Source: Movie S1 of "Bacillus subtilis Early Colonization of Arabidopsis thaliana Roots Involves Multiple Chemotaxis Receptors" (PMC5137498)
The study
The authors put the soil bacterium B. subtilis together with Arabidopsis seedlings in liquid medium and test what motility, chemotaxis and biofilm formation do in root colonization, using reporter strains, mutants and cell counts.

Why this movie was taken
It is part of the basic description of the start of the bacterium-root interaction. A Col-0 seedling root in MSNg (a defined medium with 0.05% glycerol) was inoculated with wild-type B. subtilis (NCIB 3610), and filming began immediately afterwards (time 0). The strain carries Phag-cfp (flagellar gene reporter) and PtapA-yfp (biofilm matrix gene reporter), but the frames shown are transmitted light only (called bright-field in the text, phase-contrast in the figure legend), so no fluorescence is seen. Single panel, 60x objective, real-time recording; the frame interval and total duration are not stated, and there is no clock or scale bar. The root is the large pale structure; the bacteria are the small rods.

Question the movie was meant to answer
What do individual bacteria do in the medium and at the root surface in the first moments after inoculation?

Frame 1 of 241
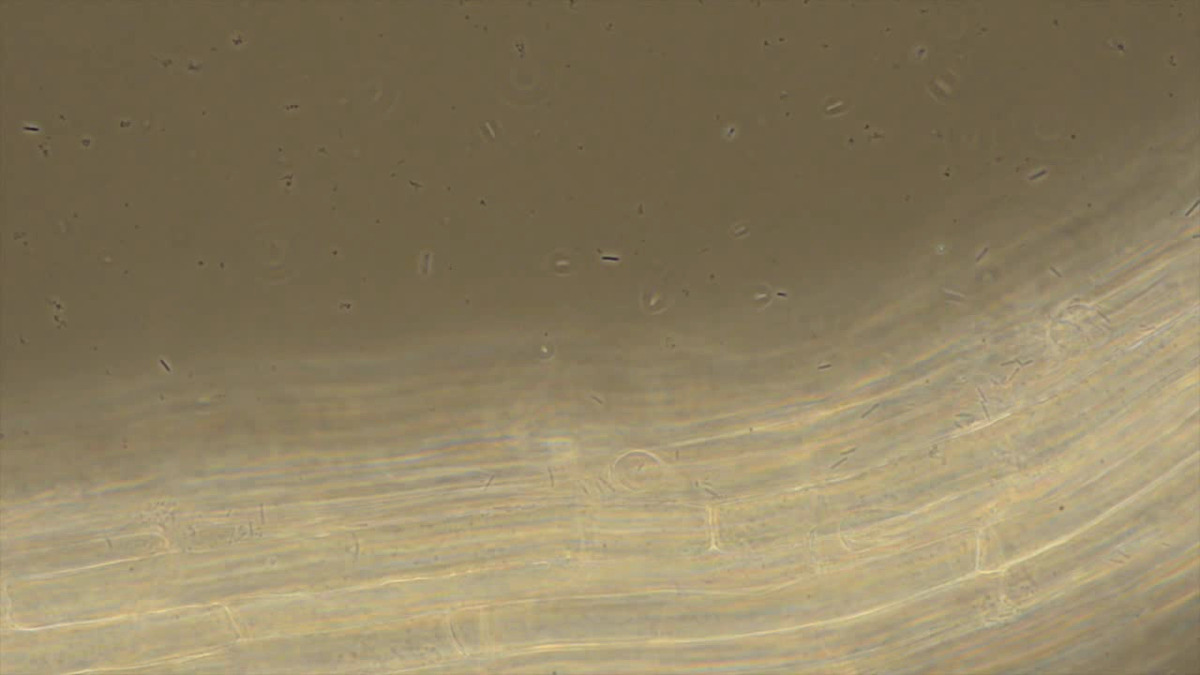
A young Arabidopsis root has just met motile Bacillus subtilis, and colonization stands at its earliest step, with single cells in the medium and a few already against the epidermis. The root's surface is a sheet of long epidermal cells, whose side walls run along the root and whose short end walls cross between them; the rounded outlines on it may be root hair bases seen end-on. From other work, roots leak sugars, amino acids and organic acids, and B. subtilis swims by rotating flagella in runs and tumbles, biased by chemoreceptors toward such attractants. Later, attached cells can repress flagellar genes and make matrix, including TapA, which helps anchor TasA fibres. Transmitted light shows neither reporter, so gene state must be inferred from behaviour.

In the medium the rods are mostly separate and point in many directions, some sharp and others ringed because they lie at other depths, as expected of a dispersed planktonic population. Over the root, small loose groups of rods lie near cell ends and a rounded outline, but no continuous biofilm is visible. One frame cannot separate attached cells from passing ones; the coming frames can test swimming, drift and attachment, and whether cells gather at preferred sites.

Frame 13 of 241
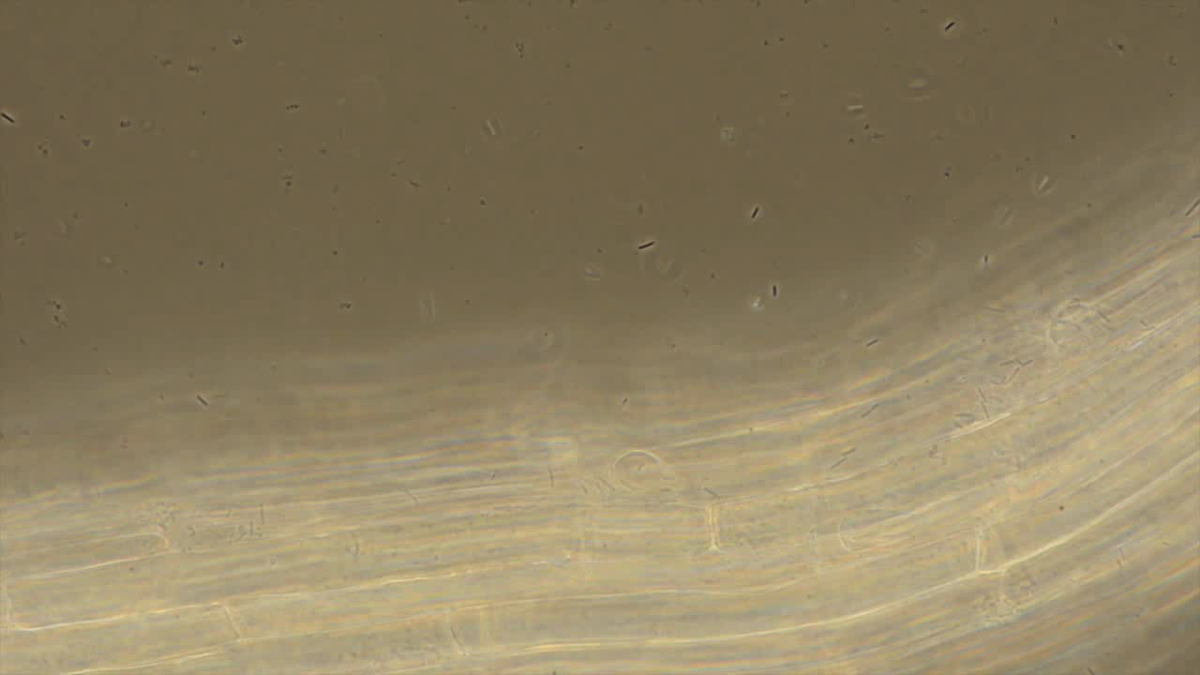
The free bacteria are swimming: over this interval several rods travel one to three body lengths in different directions, which one shared current would not produce. A rod at the root margin glides roughly along its long axis, as flagellar propulsion would drive it, and another moves obliquely over the root, while one further out heads away from it. A rod close to the root edge swings about a quarter turn almost in place, probably a tumble-like reorientation, although Brownian rotation could contribute. Others sharpen or fade as they swim or tilt through depth. No net movement toward the root is evident, so chemotaxis cannot be judged yet.

By contrast, the rods beside the rounded outlines and near cell ends on the epidermis keep their positions and angles. This supports early attachment rather than passing contact, though cells may simply be resting there. Such holding is too early to require matrix; flagellar or surface adhesion is a guess.

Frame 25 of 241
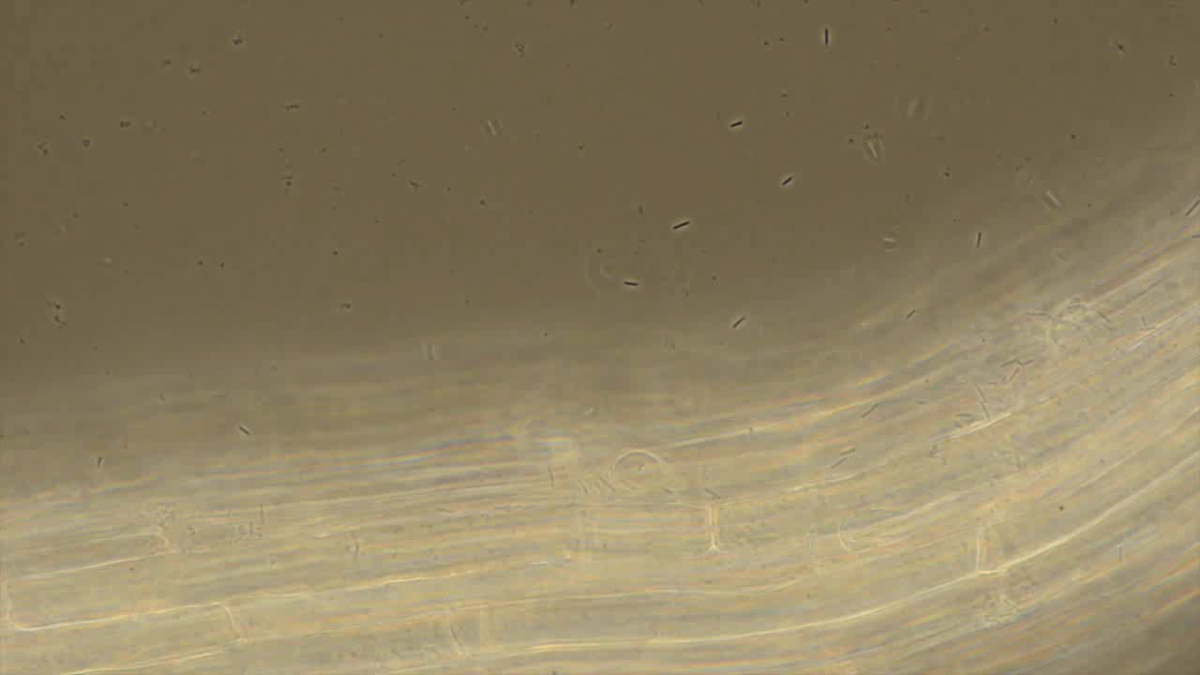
Individual bacteria are alternating fairly straight runs with changes of heading, the basic pattern that chemotaxis can bias. Two rods in the medium and one along the root margin travel steadily for two or three body lengths, largely along their long axes, while others swim toward the root, so propulsion by flagella still fits better than a shared current. One of the forward-moving rods repeatedly changes tilt without losing its path, probably body wobble as it counter-rotates against its flagellar bundle.

The rod that turned near the root edge tilts again, then swims rootward beside a second cell that came into focus, which strengthens the tumble reading. Only one of the pair is sharp at the end; the other probably changed depth. Arrivals and departures are mixed, so there is still no evident net attraction.

Most rods grouped on the epidermis still hold position and angle, and no passing cell is clearly seen to join them.

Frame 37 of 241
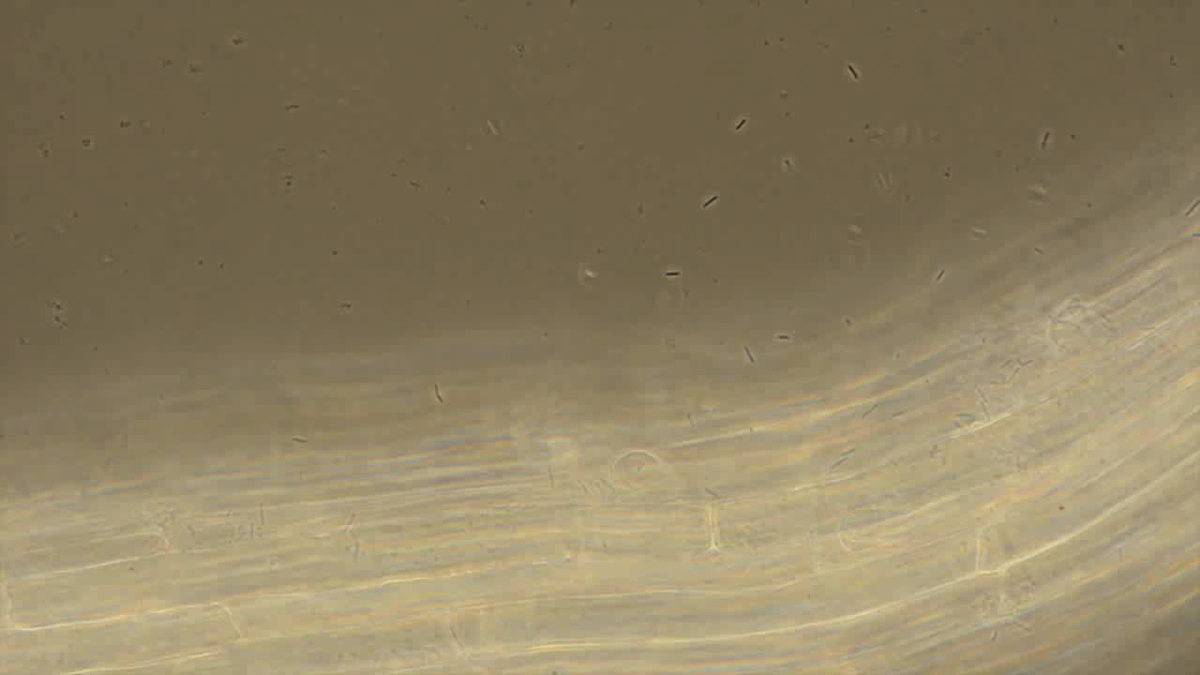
Motility now differs from cell to cell: some bacteria are running while near neighbours turn almost in place. Two rods in the medium advance about two body lengths, largely along their axes, and another runs farther along the root. Between them, one cell hardly advances and swings end-on, while another merely changes angle, probably a pause or tumble-like reorientation, or weak propulsion. Many of the runners move in the same sense along the root, so slow flow may add to swimming, but those nearly stalled neighbours argue against flow alone.

At the root edge, one rod swings steeply rootward and then advances about two body lengths, while a second tips from end-on to flat nearby without landing. In *B. subtilis*, other work shows that attractant raises CheA activity and CheY-P prolongs runs; such biasing cannot be judged from these few paths.

On the epidermis, most groups keep their arrangement, but two newcomers now lie against it. One rod slides in beside the attached cell near the bend and stops, and another arrives farther along the root and begins to tip up from the surface. They could be the first landings, if they stay. In a third place, one member of a zigzag group near the bend has changed its angle, so some attached cells can still pivot.

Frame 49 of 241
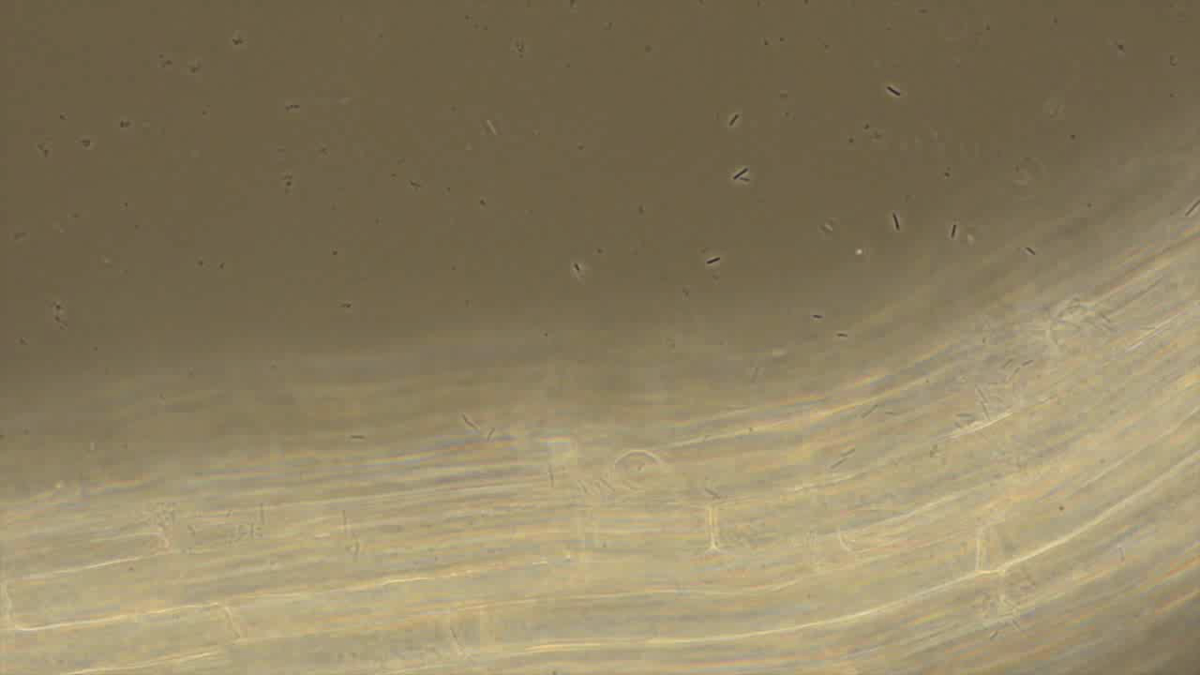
The swimmers are propelling themselves independently, and slow flow now looks like a minor contributor at most. In the medium, two rods approach from opposite directions, each covering two to three body lengths, and end side by side. Beside the root edge, another two pass each other along the root, so a current carrying all of them is hard to sustain. One rod near the first pair barely advances, so pausing or weak propulsion still varies between neighbours.

Traffic is also two-way across the root margin: one rod comes into focus as it swims rootward, while a nearby rod runs about three body lengths away. Such exchange fits run-and-tumble exploration. The rod that had turned rootward slows, swings again and blurs at the edge, probably leaving the focal plane, so landing cannot be claimed.

Two newcomers, by contrast, stay on the epidermis for the whole interval. The one beside the bend changes tilt but not place. The other swings from oblique to upright about its lower end, which stays put; a cell held by one pole and free at the other would do this. These are the first cells that arrive and remain, so contact has become attachment, though it may still be reversible.

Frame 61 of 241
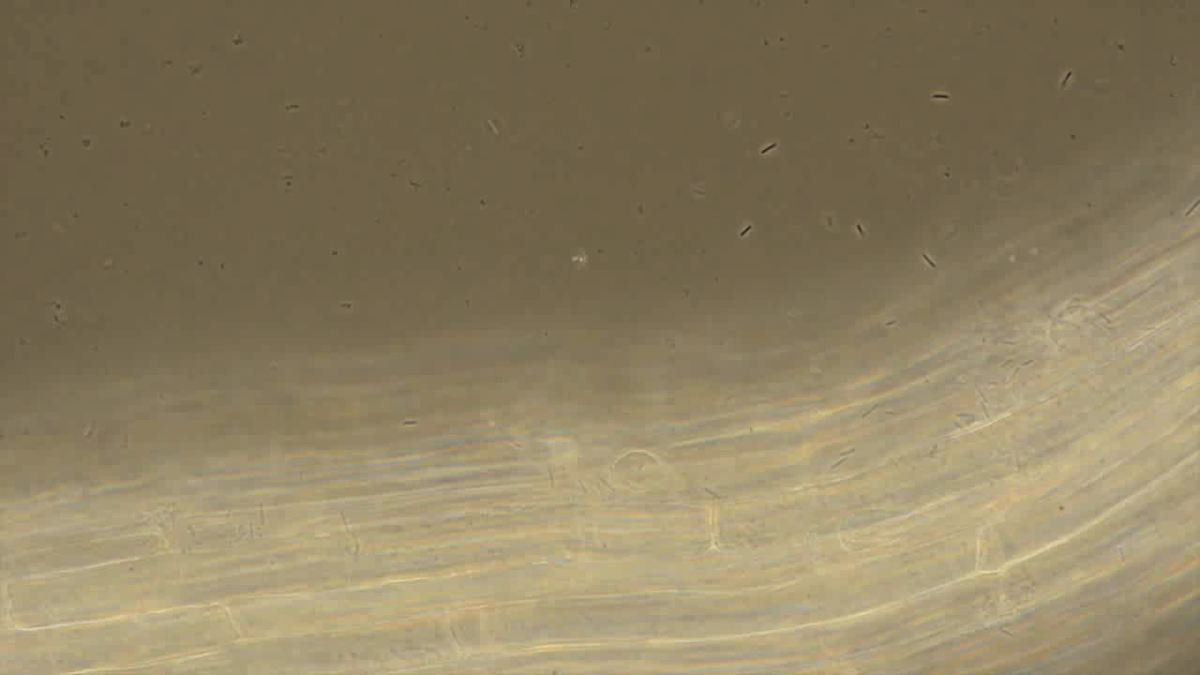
The swimmers' paths share a bias that random turning would not give: nearly all the long ones bend to the same side. Up to now, six of seven long tracks curve counterclockwise as viewed and none curves clearly clockwise, whether the cell is near the root or well out in the medium. From other work, flagellated cells near a solid wall swim in circles because body and flagellar bundle counter-rotate (PMC4438609). The sharp swimmers are therefore probably skimming a chamber surface such as the cover glass. One rod curves toward the root over about three body lengths in just this sense, so its rootward turn need not be a response to the root.

Meeting another cell does not hold cells together. The two rods that had ended side by side separate; one swims on away from the root while the other passes the opposite way and blurs. The nearly stalled rod beside them stays in place, then loses focus, probably by changing depth.

At the root margin, two passing rods keep separating, and a rod over the epidermis travels on. The two recent arrivals stay: the upright one leans from one side of vertical to the other about its lower end, consistent with attachment by a pole.

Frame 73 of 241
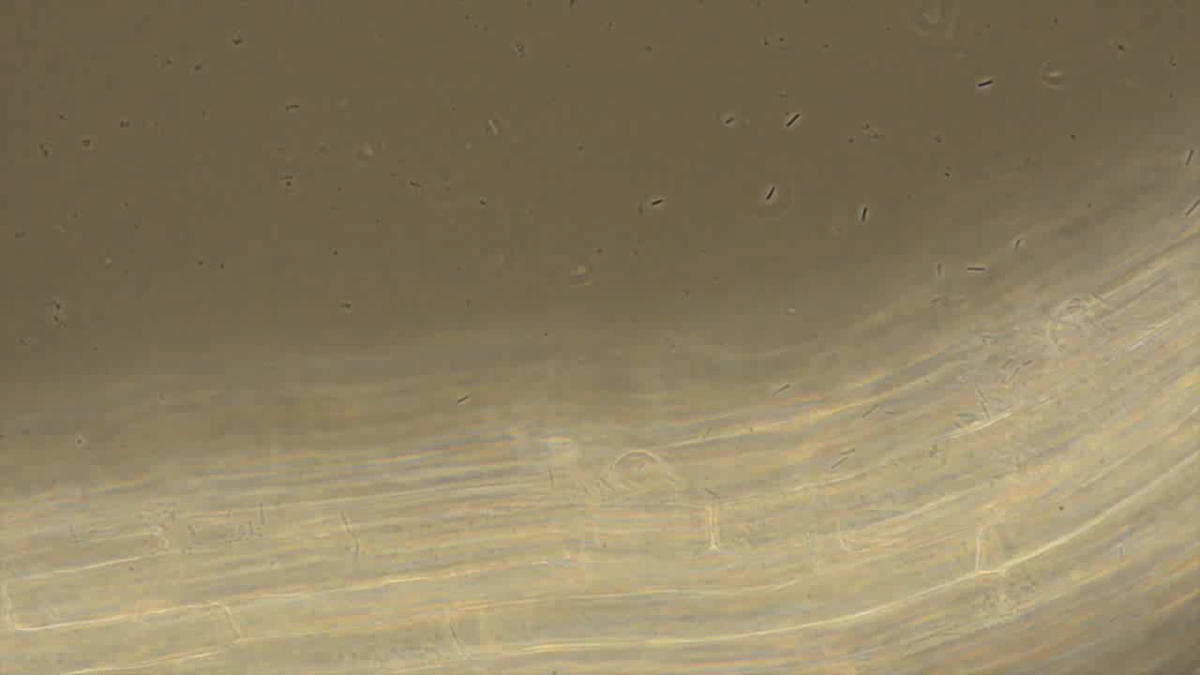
Near the root, a bacterium's path bends without a stop and without attachment. The rod that had been curving rootward keeps its pace for about two to three body lengths while its axis swings from rootward to a shallower angle with the margin. Alignment with the root could do this, but rods far out in the medium are arcing to the same side at the same time, so circling along a chamber surface explains it without the root. A second rod comes into focus, crosses close to this track heading rootward while rocking in tilt, and parts from it, so close passage again fails to hold cells together.

In the medium, three rods run about two body lengths in roughly parallel directions along the root, but another comes into focus running the opposite way. A neighbour advances only about one length while its axis swings, and others blur as they change depth. A rod that had been over the epidermis also travels on, angling outward, so it was not captured.

The established epidermal groups keep their arrangement. The two earlier arrivals, one beside the attached rod near the bend and one standing on its lower end, also remain, while no new cell is seen to land.

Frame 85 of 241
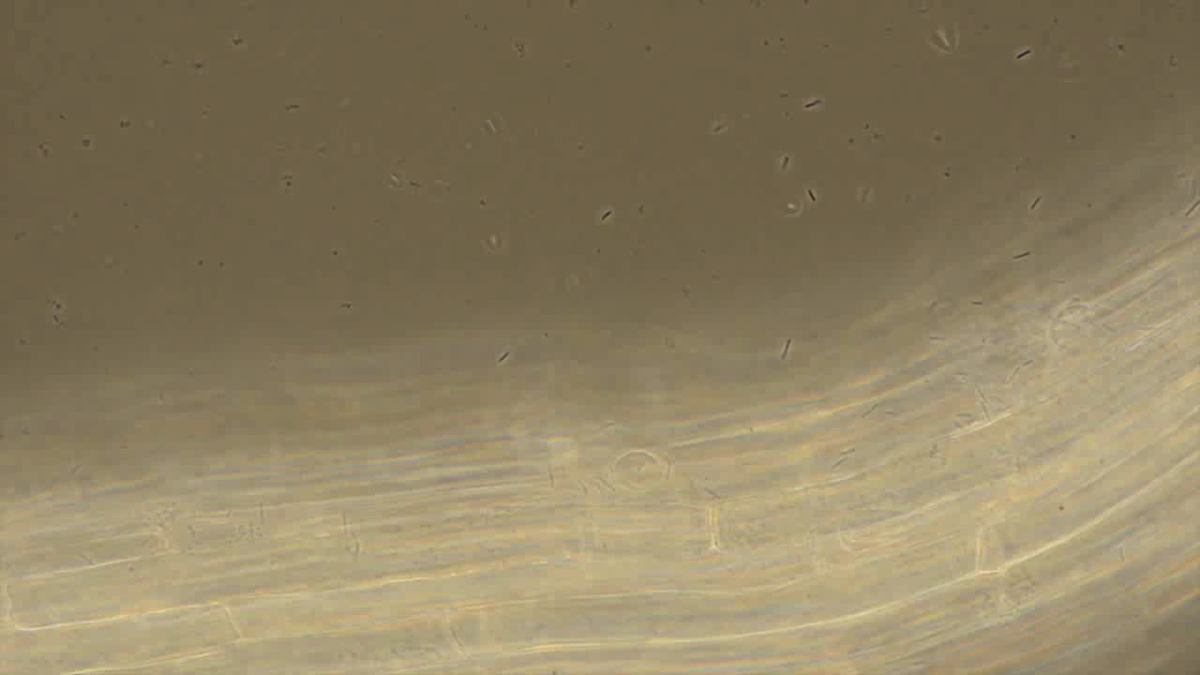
Bacteria are now leaving the root margin as readily as they reach it, so being near the root does not commit a cell to colonizing it. One rod at the edge lies nearly along the root, swings steeply outward, then swims away over about two body lengths. Its rotation comes mostly before the faster run, as a reorientation would produce, though the cause of the turn is unclear. Two more rods swim outward, one from over the root edge and one from beside the bend.

The rod that had been curving keeps turning to the same side and now runs about two to three body lengths close to parallel with the bending margin. Its arc resembles those of swimmers far from the root, so it probably matches the margin only in passing.

In the medium, one rod runs against two others, while slower neighbours rock or fade through focus. On the epidermis, one member of the zigzag group near the bend, the rod that had pivoted earlier, blurs and is gone, while its partners stay. It most likely detached, though tilting out of focus is possible. Early hold on the root is therefore not permanent, and this interval's departures give no support for net attraction.

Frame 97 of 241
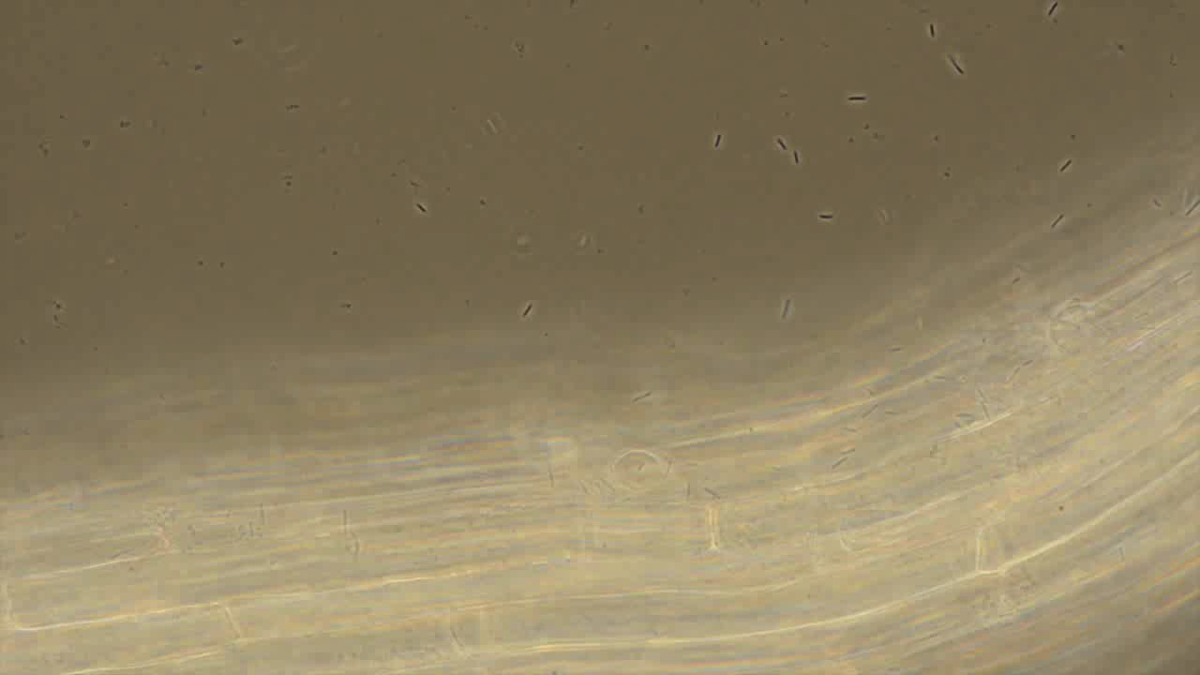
Two bacteria settle on the epidermis in this interval, so landing is now visible. One rod comes in toward a short end wall between epidermal cells, draws to a stop within a few frames and then holds. Another slides along the long side wall between two cells farther along the root and comes to rest against it. Grooves at cell junctions may offer sheltered contact, but two cells cannot show a preference. Near the bend, a blurred cell hovers almost without moving above an attached rod.

Most swimmers, by contrast, use the root margin as a two-way route. Two rods run side by side along the bend for two to three body lengths, one swinging from a shallower and the other from a steeper angle toward the margin's slope. The first is simply continuing its one-sided arc, so brief guidance by the root is needed at most for the second. Over the nearby epidermis, a third rod swims the opposite way, so flow does not explain this traffic.

Two earlier leavers swim outward another two to three lengths, while three rods in the medium head rootward, two sharpening from blur. One rod ends almost end-to-end with a slowly pivoting neighbour; they approached from apart, so this is not a dividing pair or chain.

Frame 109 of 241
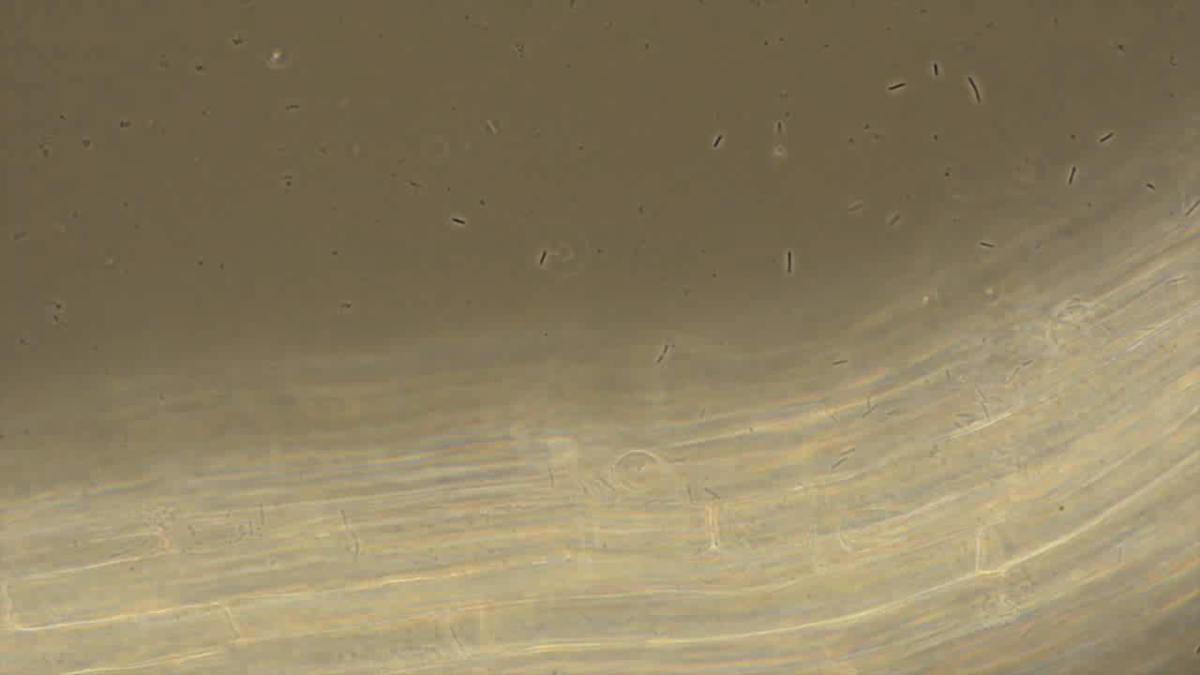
A bacterium lands directly beside an attached one. The cell that hovered, blurred, above the rod near the bend sharpens by the end of this interval into a rod touching its neighbour at an angle, so the two form a V. Descending or tipping into the focal plane at the surface would look like this; contact with the other cell may have helped, but that is a guess. The rods that settled at the end wall and along the side wall keep their places.

Among swimmers, outward motion dominates. At least six rods run outward from beside or over the root margin or in the medium, mostly along their axes for two or three body lengths, while only two rods well out in the medium head rootward. This small sample could be chance rather than repulsion, especially as cells out of focus go uncounted.

The two rods that ran together along the bend part: one follows the margin, while the other keeps turning in its earlier sense and swims off, as a circling cell would. The near end-to-end pair slides into overlap, then separates as one tips end-on and blurs. Nearby, a longer rod flexes near its middle as it moves, probably two daughters still joined at a septum.

